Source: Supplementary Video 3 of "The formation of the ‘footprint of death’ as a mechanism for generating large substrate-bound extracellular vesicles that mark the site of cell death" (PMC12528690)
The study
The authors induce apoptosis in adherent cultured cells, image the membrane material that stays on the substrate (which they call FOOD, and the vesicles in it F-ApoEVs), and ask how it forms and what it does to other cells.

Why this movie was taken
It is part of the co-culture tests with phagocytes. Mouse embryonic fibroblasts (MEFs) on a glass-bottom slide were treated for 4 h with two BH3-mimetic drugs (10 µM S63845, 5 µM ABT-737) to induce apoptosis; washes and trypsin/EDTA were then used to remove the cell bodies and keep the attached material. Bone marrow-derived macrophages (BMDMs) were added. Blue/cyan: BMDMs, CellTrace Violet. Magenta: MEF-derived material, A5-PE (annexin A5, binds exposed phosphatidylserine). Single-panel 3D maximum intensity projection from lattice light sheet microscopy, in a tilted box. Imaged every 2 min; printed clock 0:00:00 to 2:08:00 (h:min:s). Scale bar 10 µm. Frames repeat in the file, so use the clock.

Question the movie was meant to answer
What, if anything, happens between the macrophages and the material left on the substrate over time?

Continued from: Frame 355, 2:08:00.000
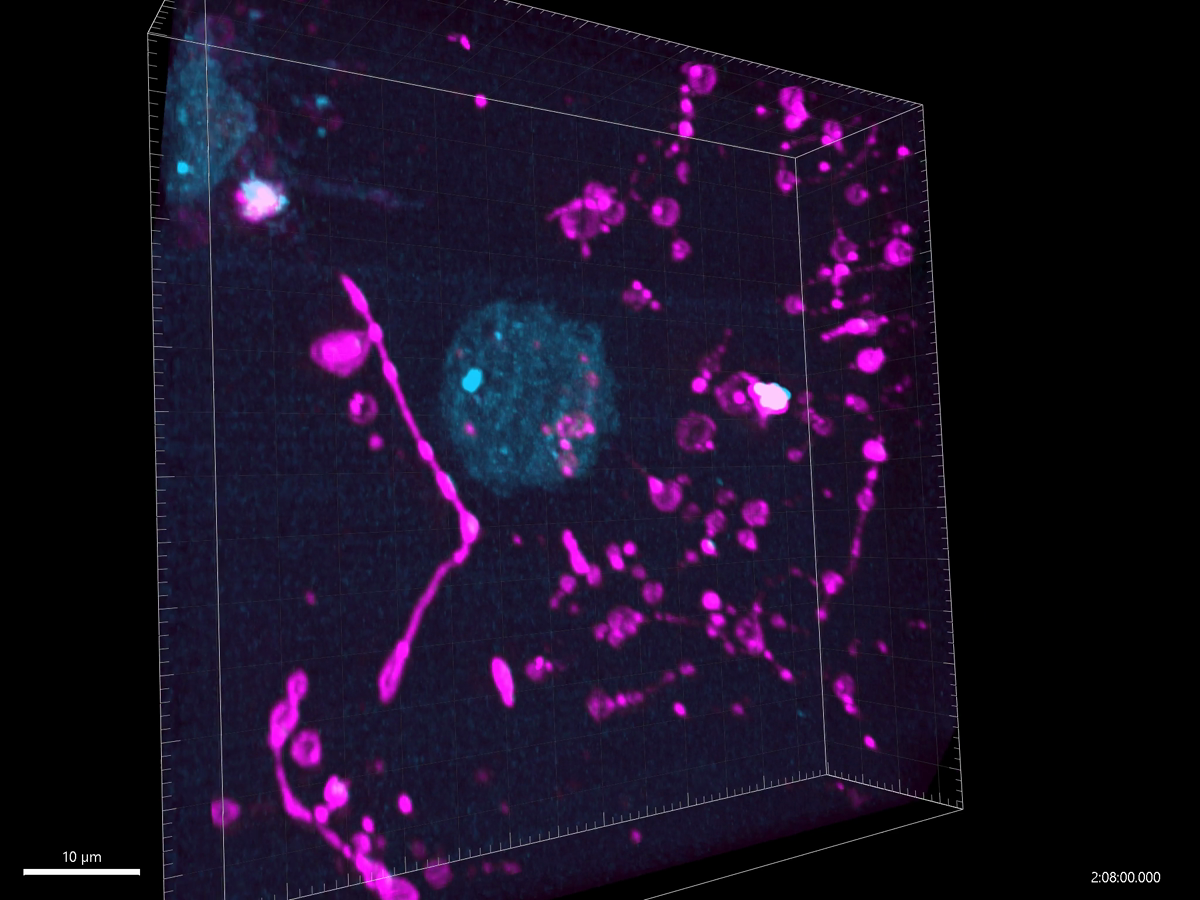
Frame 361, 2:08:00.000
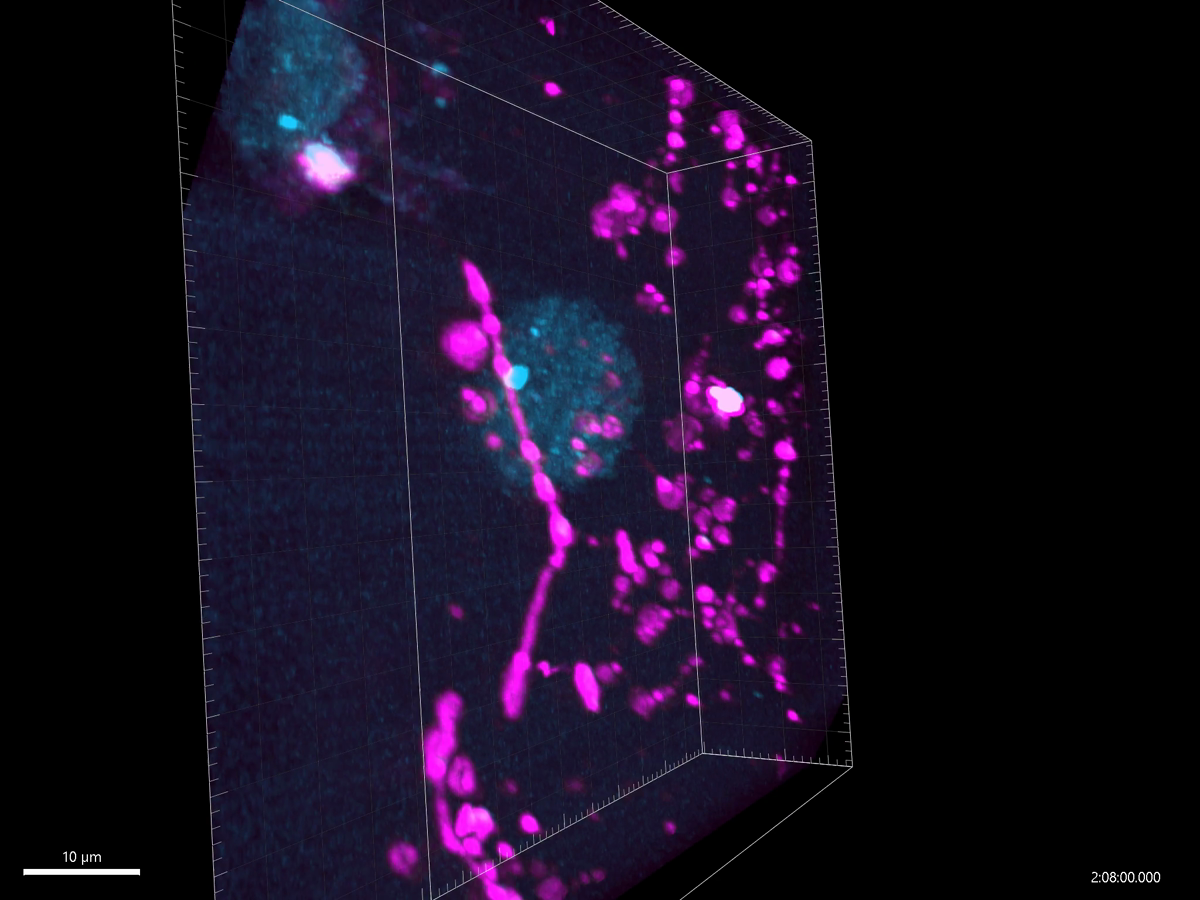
The macrophage's catch is splitting into vesicles held well up in the cell and one ring at its base. The clock remains at 2:08, and the wider turn only changes the viewpoint, so the strand crossing the cell and its large punctum is not renewed contact.

Two A5-positive rings that overlapped now separate by about 2 µm. After allowing for foreshortening, one slides relative to the cell nearly as far as nearby residue, so it lies within about 1 µm of the residue layer. The other keeps close to the cell's mid-height, as does the punctum. The higher ring, and the other vesicles raised with it, are probably in phagosomes, while the basal one may lie in a phagosome near the underside or in a cup that has not closed. Nothing in this unchanged volume bears on digestion.

A small A5-positive spot passes across an elongated fragment near the lower strands, showing that it is raised. It is probably the loose debris noted earlier, so even vesicles off the substrate can go uneaten.

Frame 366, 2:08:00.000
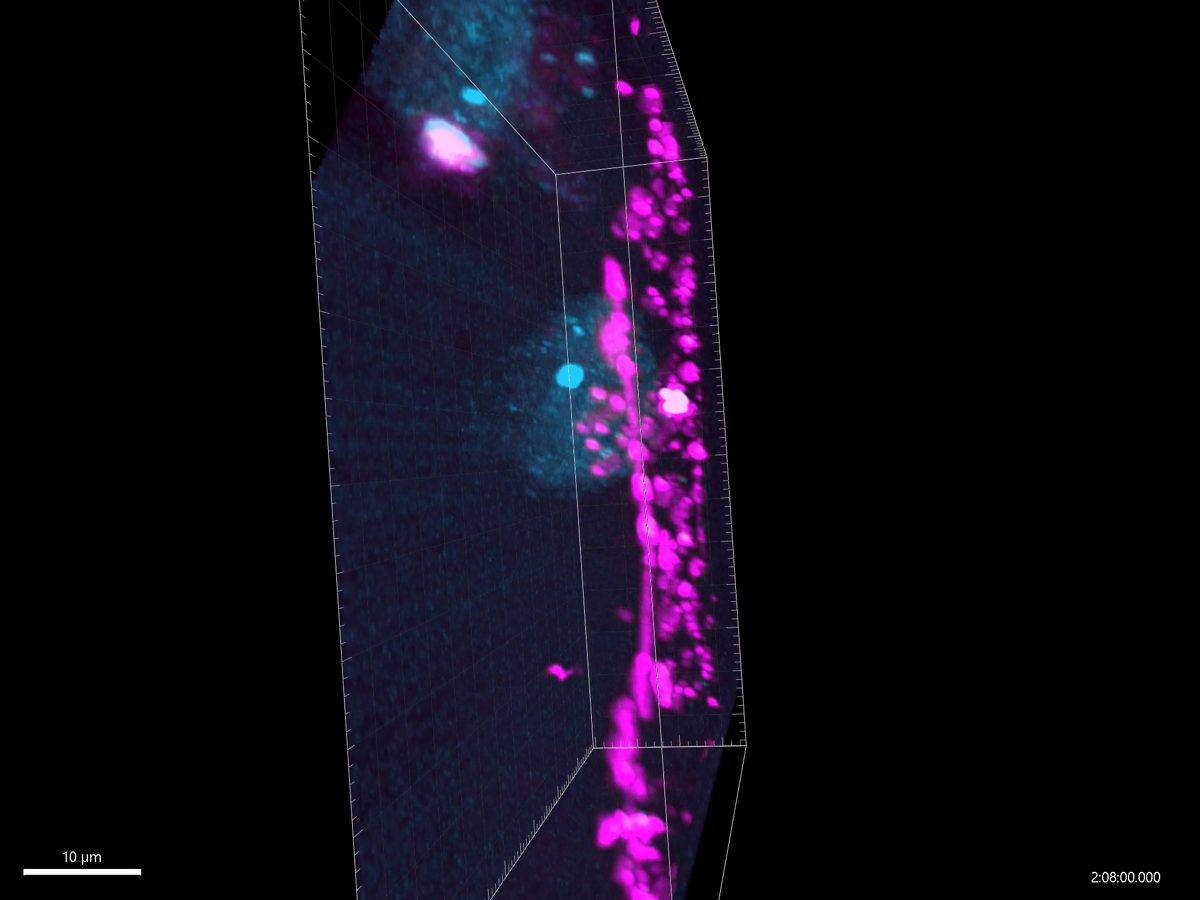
The macrophage holds most of its captured F-ApoEVs above the substrate, so internalisation stays the likeliest reading. The clock is still at 2:08 and the volume only turns close to edge-on from the other side, so nothing has crawled, clustered or fused.

A large uneaten vesicle that sat beside the escaped strand now collapses onto it, as substrate-level residue should. About six small A5-positive vesicles within the cell do not: they stand roughly 2–6 µm clear of the residue layer, and only the basal ring is likely to be hidden in the band.

The large CellTrace punctum, about 5 µm up, lies level with the highest of them but on the opposite side of the cell, and touches none. That would fit phagosomes not yet fused with this probable endolysosome, but smaller compartments are not excluded, deep surface pockets remain possible and digestion is unproven.

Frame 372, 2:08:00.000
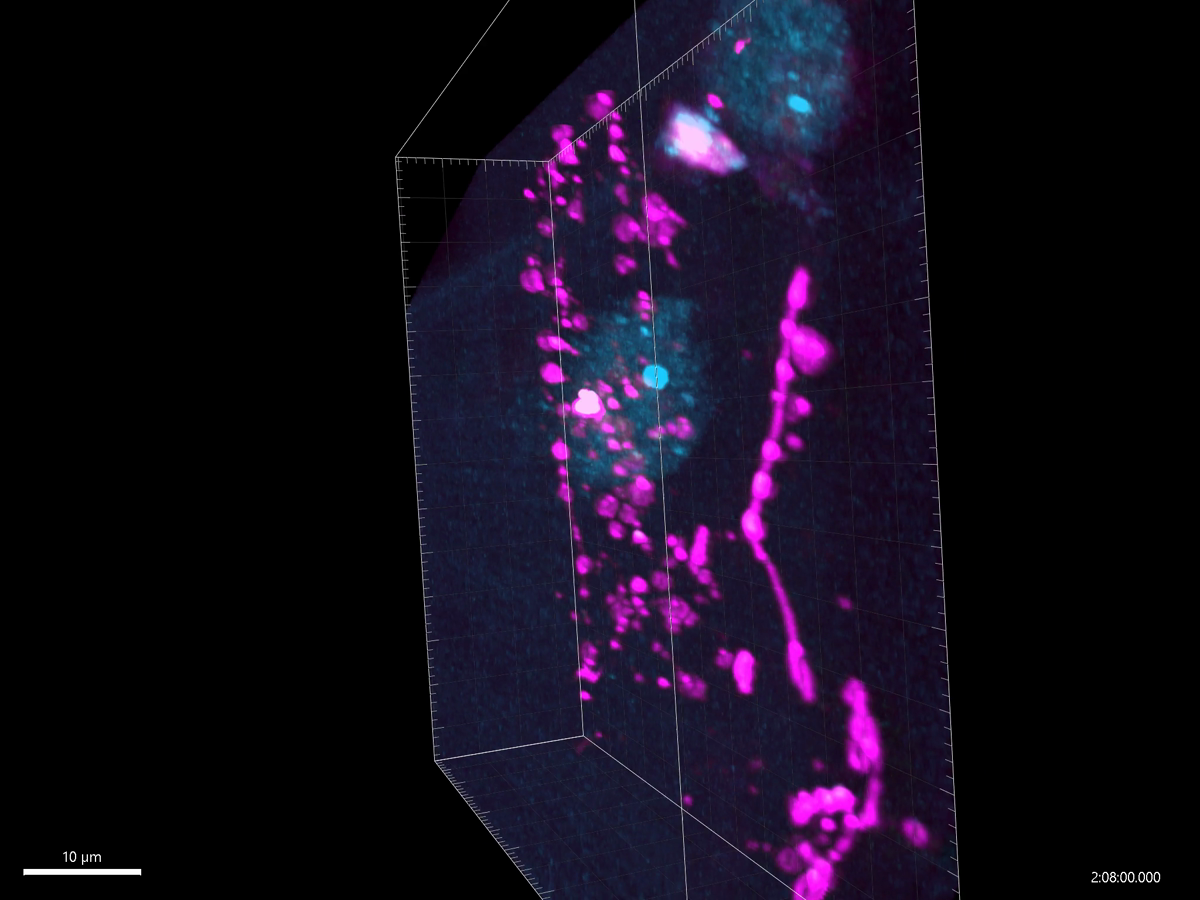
The macrophage holds its catch across much of its lower half and up to mid-height, which makes shallow trapping beneath the cell less likely for the highest vesicles. It is still the 2:08 volume, turned through edge-on to an oblique view from the substrate side, so nothing has moved.

When the residue collapses into one line, several A5-positive vesicles stand about 2–6 µm above it within a cell body roughly 11 µm tall. The highest come close to the large CellTrace punctum's level of 5–6 µm, yet remain several micrometres from it sideways. Their later overlap is viewpoint, not fusion, and a deep surface pocket remains possible.

The corner macrophage's dual-positive body looks higher still from this side because it is nearer the viewer; its true height is about 9 µm above the residue. It probably clings to that cell's flank, or floats beside it. The other dual-positive body lies at residue level. Digestion remains unproven.

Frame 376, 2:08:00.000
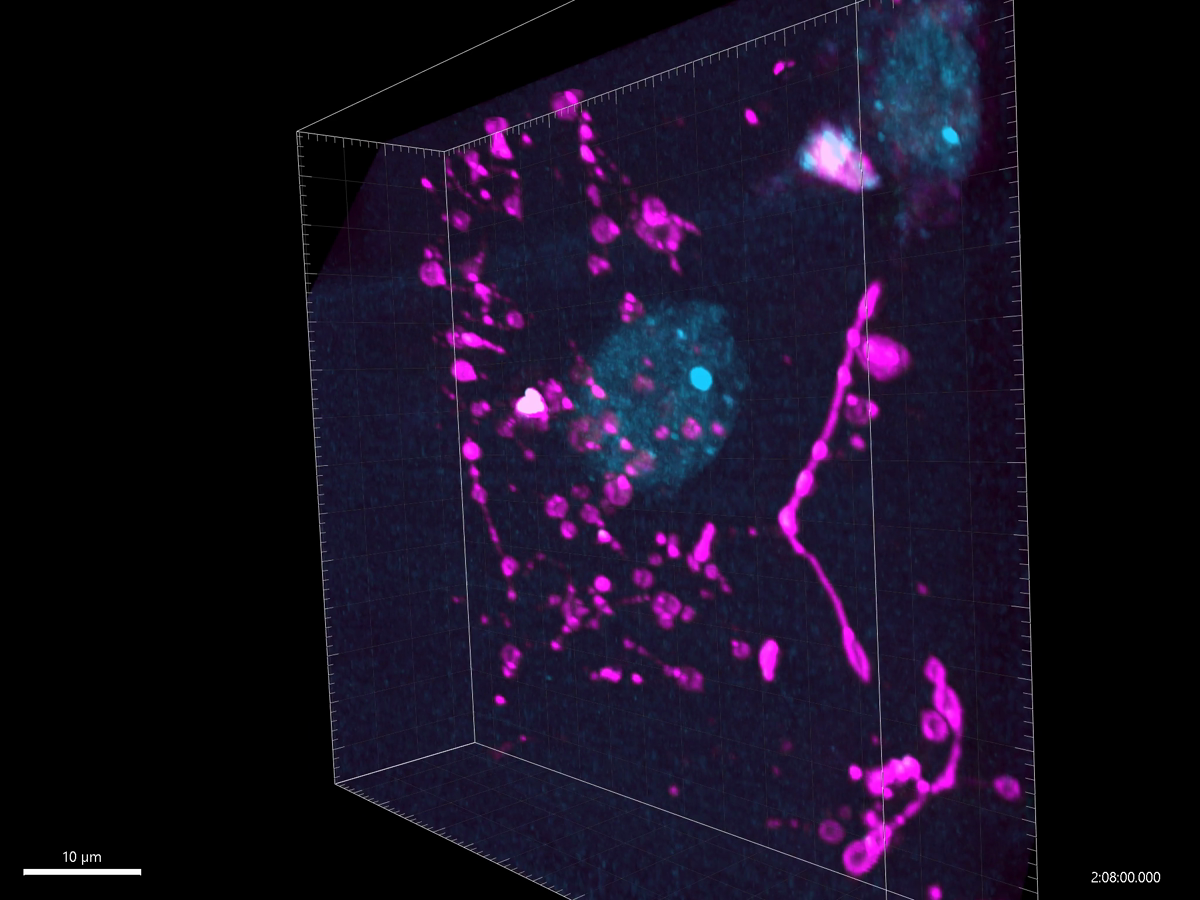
The macrophage keeps most of its candidate vesicles raised off the substrate, with one ring near its base. The clock stays at 2:08 and the volume turns from steeply oblique toward face-on, so residue sliding past the cell is viewpoint, not release.

The dual-positive body that overlapped the macrophage now lies roughly 3–4 µm outside its visible margin, so it has not been engulfed. The ring below the large CellTrace punctum shifts almost with the residue, about 1 µm above it. Two dimmer A5-positive vesicles shift less and sit about 2.5–3 µm up. Two rings and a bright spot toward the margin away from the escaped strand sit higher, about 4–6 µm up, and are the best phagosome candidates. Bright spots that cross the outline together with the residue belong to the substrate layer and not to the catch. The dimness of some raised vesicles could reflect annexin loss, or simply smaller size.

Two A5-positive spots that lay near the corner macrophage also slide well clear, so they are not its catch.

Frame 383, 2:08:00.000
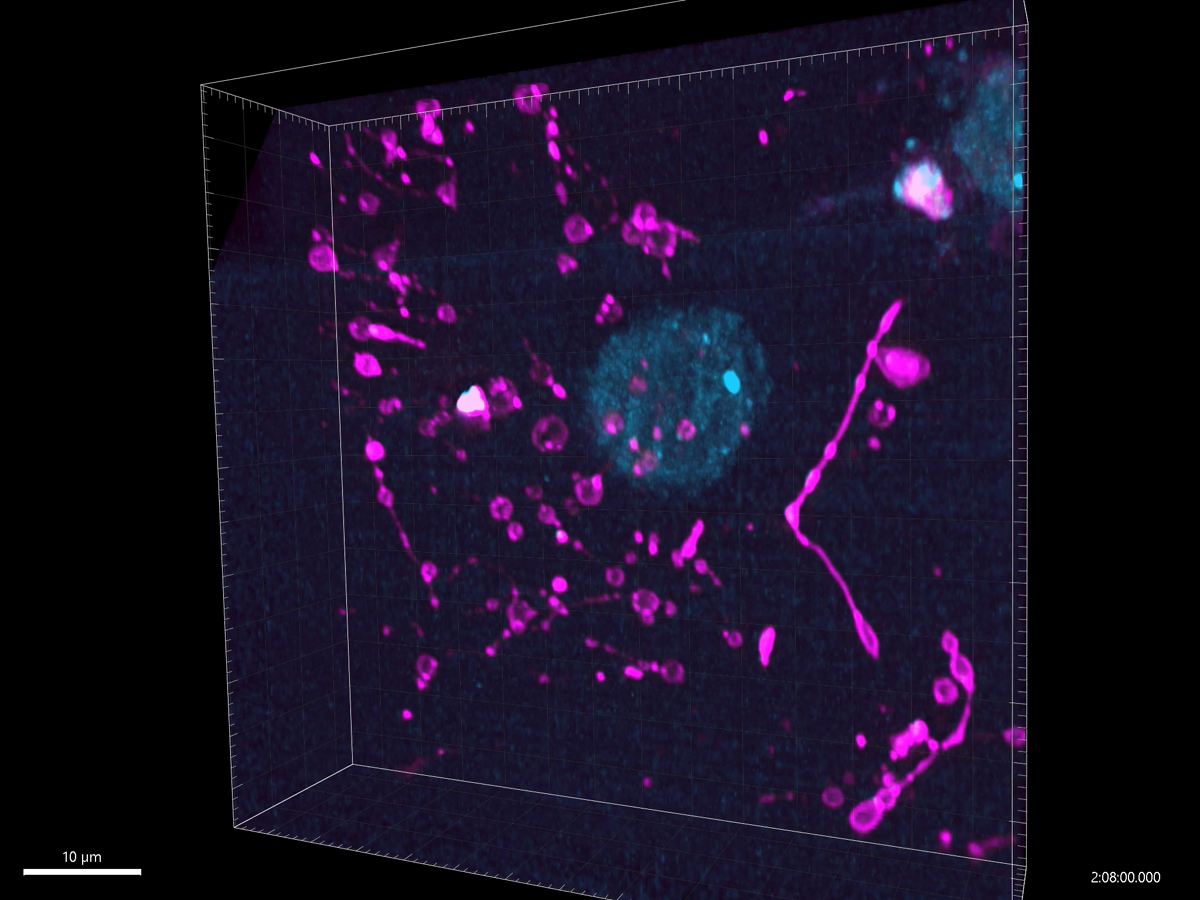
The macrophage keeps a mixed catch, with most F-ApoEVs held well off the substrate and one ring close to its base. The clock remains at 2:08 and the volume turns toward face-on, so vesicles crossing the cell margin are not being expelled.

The large hollow vesicle and a bright spot that overlapped the cell's flank slide clear with the residue, confirming that they lie outside it on the substrate. A ring and small spots near that flank instead travel almost with the cell, and another spot moves right across to the opposite margin, much as the large CellTrace punctum does. These sit near mid-height, roughly 4–6 µm above the residue. The ring below the punctum still follows the residue fairly closely, about 1 µm up, and remains the weakest candidate for a closed phagosome, although it had moved with the cell.

The corner macrophage's dual-positive body shifts far more than nearby residue, supporting its raised position. Deep surface pockets remain possible, and digestion is unproven.

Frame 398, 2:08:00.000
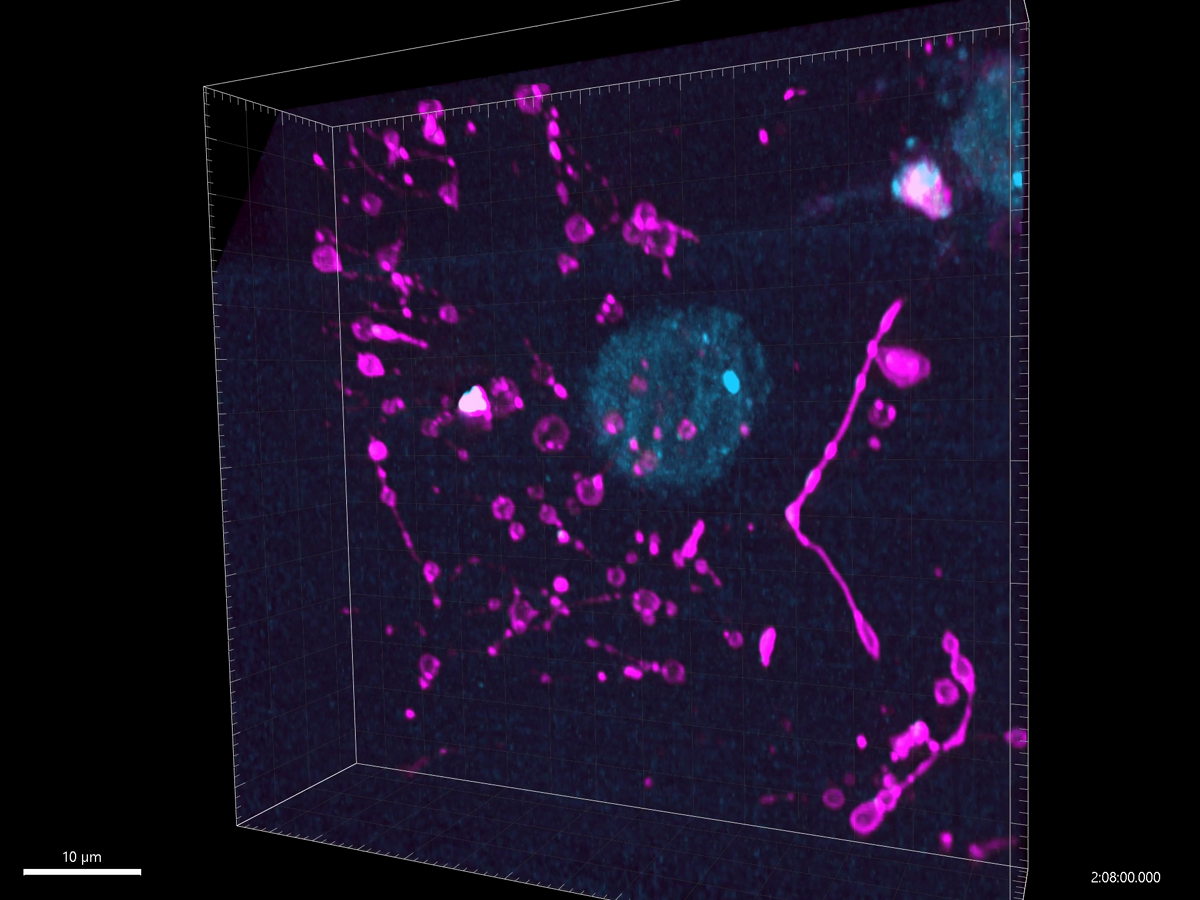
The macrophage and its captured F-ApoEVs have not changed: the clock stays at 2:08, and the same volume only rocks by a degree or two and returns. Neither the cell nor any vesicle moves independently, and the turn is too small to add depth information.

The macrophage ends the movie rounded, with several small A5-positive rings and spots within its outline, still hollow where they can be resolved and apart from the large CellTrace punctum. The spot at the cell's visible margin lies about 4–5 µm up. It had moved out from the captured group at about 1:20–1:24 and then stayed with the cell, so it is more likely inside than stuck on from the residue.

Over two hours, this one cell carried off a few small vesicles, dropped the largest one and tugged on a strand that escaped, leaving most residue uneaten. The signal of its remaining catch fell to less than half while the residue kept its own. Phosphatidylserine exposure alone therefore did not ensure uptake here; strong anchorage probably limited it, and annexin masking may have contributed. Engulfment is likely; digestion is suggested by the fading but unproven.

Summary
BH3-mimetic drugs trigger BAX/BAK-dependent apoptosis, and the dying fibroblasts leave phosphatidylserine-exposing strands and vesicles attached to the substrate. At 0:00 a macrophage sits on this residue with an A5-PE-positive cluster at its margin. By about 14–23 min the cluster lies well within the cell outline, and it travels with the cell as it crawls. After 0:42 the cluster loosens: its largest vesicle, about 2.5 µm, is dropped back onto the substrate, while the smaller rings stay and disperse, probably in separate phagosomes. From about 0:33 the macrophage extends over a long strand, and by 0:43 it has drawn out a tether. The tether snaps to a short stub between 0:58 and 1:00, a few small pieces are pinched off by 1:20, and the last stub disappears by 1:26, probably recoiling into the strand. From about 1:24 the captured vesicles lose A5 signal and some break up; by 2:08 less than half remains, while the residue keeps more than 90%. The rotated volume puts most remaining vesicles about 2–6 µm above the substrate and one ring about 1 µm up. Much residue remains uneaten. Uptake was therefore local and selective, probably a contest between actomyosin pulling and substrate anchorage.

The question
The movie answers partly. It clearly shows that a macrophage contacts the residue, pulls on it and carries away small F-ApoEVs: the cluster moves with the cell by 0:28, and the tether forms by 0:43. Engulfment is likely, because at 2:08 several vesicles lie at mid-height in a cell about 11 µm tall. It is not proven, since deep surface pockets remain possible, and the dropped vesicle shows that carriage alone is not engulfment. Digestion is suggested, because only the captured vesicles fade and fragment, but annexin release, quenching or export could do the same, and none of the remaining rings has visibly fused with the largest CellTrace punctum. This is one well-followed macrophage with no control for phosphatidylserine dependence. A second movie of the study (Supplementary Video 4) also shows a macrophage carrying raised A5-positive spots as it moves, but the signal that drives uptake stays unknown.

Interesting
1. The residue remodels while the macrophage forages. Between 0:00 and 2:08 many thin links on the side away from the escaped strand vanish, leaving more isolated vesicles, and a long curved strand loses its far portion. The study's Supplementary Video 2 shows strands rounding into vesicles without macrophages, so intrinsic membrane pearling is the likelier cause, though pulling or light damage could add to it. Test: image residue without macrophages, at several light doses.

2. Size and anchorage may decide what is eaten. The strand yields a tether but escapes and the largest carried vesicle is dropped, while small vesicles are kept. I am moderately confident. Test: weaken integrin attachment, or inhibit macrophage myosin, and measure uptake against vesicle size.

3. Captured vesicles keep their A5 signal for over an hour, then lose more than half of it within about 45 min, unlike the residue. The loss is clear in this cell; its meaning is uncertain, because annexin A5 binds phosphatidylserine only with calcium and could let go in a maturing phagosome. Test: combine a covalent and a pH-sensitive vesicle label with macrophage membrane and LAMP1 markers, and vary annexin dose to check masking.

